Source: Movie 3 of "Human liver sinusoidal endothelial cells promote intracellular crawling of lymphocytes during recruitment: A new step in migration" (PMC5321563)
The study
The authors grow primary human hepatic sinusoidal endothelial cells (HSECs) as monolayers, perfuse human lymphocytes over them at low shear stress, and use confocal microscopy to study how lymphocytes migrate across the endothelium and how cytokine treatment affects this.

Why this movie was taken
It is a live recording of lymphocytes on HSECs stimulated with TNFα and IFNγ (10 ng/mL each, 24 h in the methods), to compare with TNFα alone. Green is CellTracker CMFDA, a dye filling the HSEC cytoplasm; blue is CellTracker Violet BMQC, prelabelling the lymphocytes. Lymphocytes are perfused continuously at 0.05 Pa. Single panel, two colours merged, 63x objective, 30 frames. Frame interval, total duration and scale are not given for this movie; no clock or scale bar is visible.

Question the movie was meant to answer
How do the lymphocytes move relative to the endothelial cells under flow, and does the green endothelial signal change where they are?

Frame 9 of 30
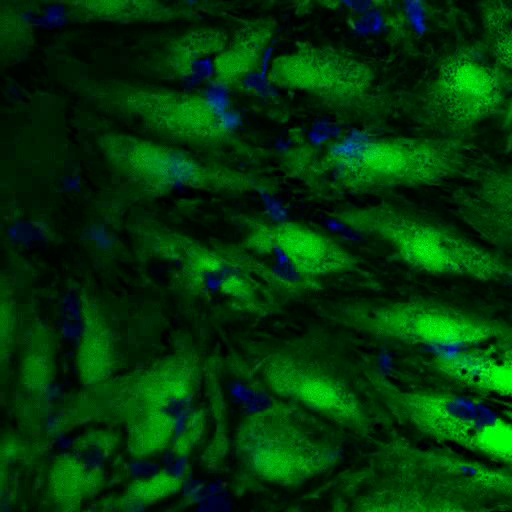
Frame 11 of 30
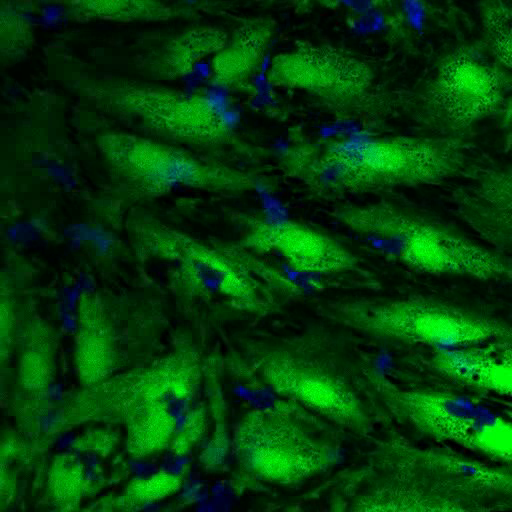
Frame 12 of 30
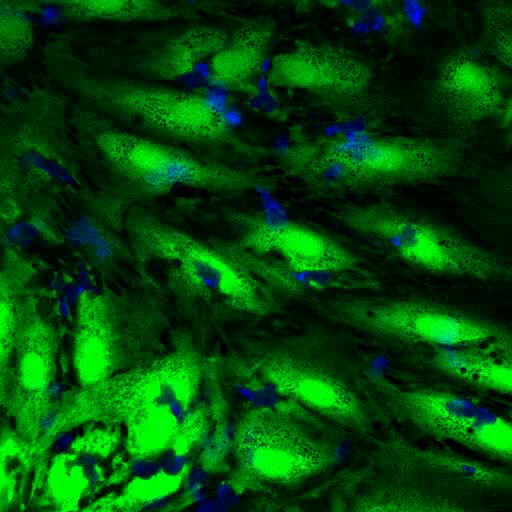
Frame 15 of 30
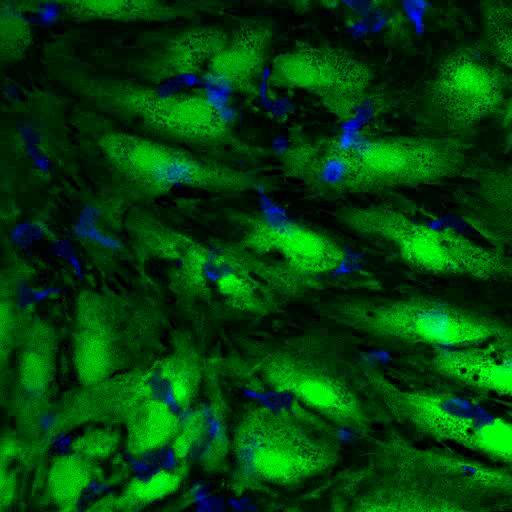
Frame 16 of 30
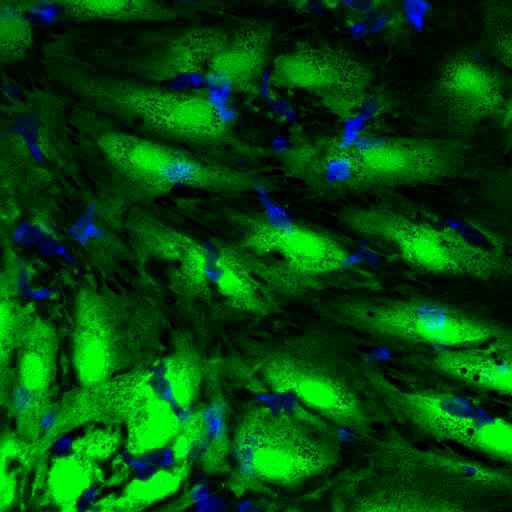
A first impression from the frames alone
Two lymphocytes take nearly the same path through a second endothelial cell. The notes and summary record route reuse only in the central cell. The full frame series shows a second case. One lymphocyte runs along the central cell's upper border (frames 8-10), enters the left end of the neighbour (11-12), passes above its nucleus (13-14) and leaves at the upper right margin (15-17). The lymphocyte that had crossed the central cell then enters the same end (18-19), follows the same nuclear flank (20-23) and leaves at the same shoulder (24-25). CMFDA refills part of the first pocket before the second arrives. With the central cell's gap used at frames 6-8 and 25-28, two endothelial cells each carry two lymphocytes on near-matching paths. Inference: each endothelial cell may have a preferred low-resistance corridor, set by nuclear position, thickness or cytoskeleton, or the first passage may leave a softened or adhesive track. Geometry alone could also produce the match, because a long cell with a central nucleus offers few routes.

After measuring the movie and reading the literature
Two lymphocytes squeeze past the same nucleus
In one cultured liver vessel cell, two immune cells passed a few minutes apart on the same side of its nucleus but entered and left at slightly different places, and one such pair cannot show that the vessel cell holds a preferred or softened track.

No test that could prove a corridor or a conditioned track can be run on these files: there is one pair, no depth, no structural stain, and no second recording with both cytokines. What can be checked is whether the two passages are there, and they are.

In the cell right of centre, one lymphocyte enters at frame 11, rides over the upper edge of the nucleus at 13-14 and reaches the upper right margin by 16-17. A second, arriving from below the central cell, enters at 18, crests the nucleus at 20-22 and reaches the right margin at 24-25. Green cytoplasm falls to about half its earlier relative level or less under each at the crest, and is back to about 94% there between them, though only 79% near the exit. The paper's Fig. 6C, at one-minute spacing, puts the passages 7-8 minutes apart.

"Nearly the same path" is too strong. The tracks coincide at the crest but lie 12-14 pixels apart at entry and exit, and the footprints overlap by only 0.26. Of two endothelial cells with more than one resolved passage, one shows the same flank throughout. In the central cell, two lymphocytes share a neck at an existing indentation and then part, and a third goes round the other side of the nucleus. So "two endothelial cells each carry near-matching paths" is not upheld.

Simple geometry explains the side but not fully the closeness. Random walks with the measured steps take the upper side 73% of the time, yet only 4-8% come as close to the first path. Letting them hug the nucleus did not change this (3.7-8.5%), and the real tracks touch the zone the model forbids, so the model is crude. The pair was chosen after the fact. The least-green route lies elsewhere. A field-wide overlap test gave p from 0.02 to 0.48 depending on settings and settles nothing.

Movies 4 and 5 are this same recording. The TNFα-only movie had no paired transit on the frames viewed.

The paper uses these very cells as its example of crawling from cell to cell, and says nothing of reuse in the passages read; Figs 2, 4 and 6 and Supplementary Figs 3 and 5 show none. T cells avoiding endothelial nuclei and later leukocytes favouring earlier sites are known. I read this as two cells heading the same way past one nucleus; a preferred strip remains possible and untested.

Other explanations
(1) A fixed corridor in this endothelial cell (thin strip, cytoskeleton, junction shape), about 20%. For: match closer than 92-96% of simple walks; the central neck, an indentation already visible at f4-5, used twice. Against: the least-green route runs elsewhere (y=199, not 224; mean distance 16-26 px); around the central nucleus, lymphocytes took both sides and left one another's route after the neck.
(2) A softened or adhesive track left by L1, about 10%. For: short interval; exit green not fully refilled (79%). Against: crest refilled by f16, and entry and exit points differ. Adhesion and stiffness unmeasured.
(3) L2 drawn by L1, which sat outside the exit in f17-22, about 5%. For: timing. Against: L2 passes below L1 and continues. Attraction unmeasured.
(4) Different depths, so an overlap in projection only, about 5%. Against: both displace green in the same imaged plane. No z data.

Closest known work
Nearest opened, for the event: PMC5321563 (source), same recording and cells; single transits reported, the second use of the flank not.
Nearest opened, for the cause: PMC4800500, T cells on endothelium avoid nuclei, less so after lamin A knockdown. Differs: on or under the layer, no successive routes.
PMC10407253 (opened): second-wave neutrophils lie nearer first-wave ones than random spots do. Differs: sites of crossing, not paths within a cell.
PMC9827561 (opened by keyword): hotspots set by uneven ICAM-1, neutrophils.
PMC8437435 (abstract only): junctional protrusions as hotspots. PMC4150060 (path of least resistance) could not be opened: a lead only.
Left as new: two lymphocytes successively on one flank of one endothelial cell, n = 1 pair. Six searches (21-23, 27-29) found no such report.

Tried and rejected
Field-wide overlap of mobile tracks against shifted tracks: first run 0.104 against 0.064-0.076, p 0.04-0.10; with likely fragments excluded and settings varied, p 0.02-0.48 over six settings. Not robust, and tracking breaks and swaps cells; counted for neither side.
Core/flank green ratio: missed the first, visible passage (1.74 at f13) because its reference dimmed; replaced by in-mask/ring ratios, which find each pocket.
Least-green route as predictor: failed.
Nucleus hugging as the reason for the close match: did not raise the fraction.
A first version of the hugging script returned no output and was rerun.

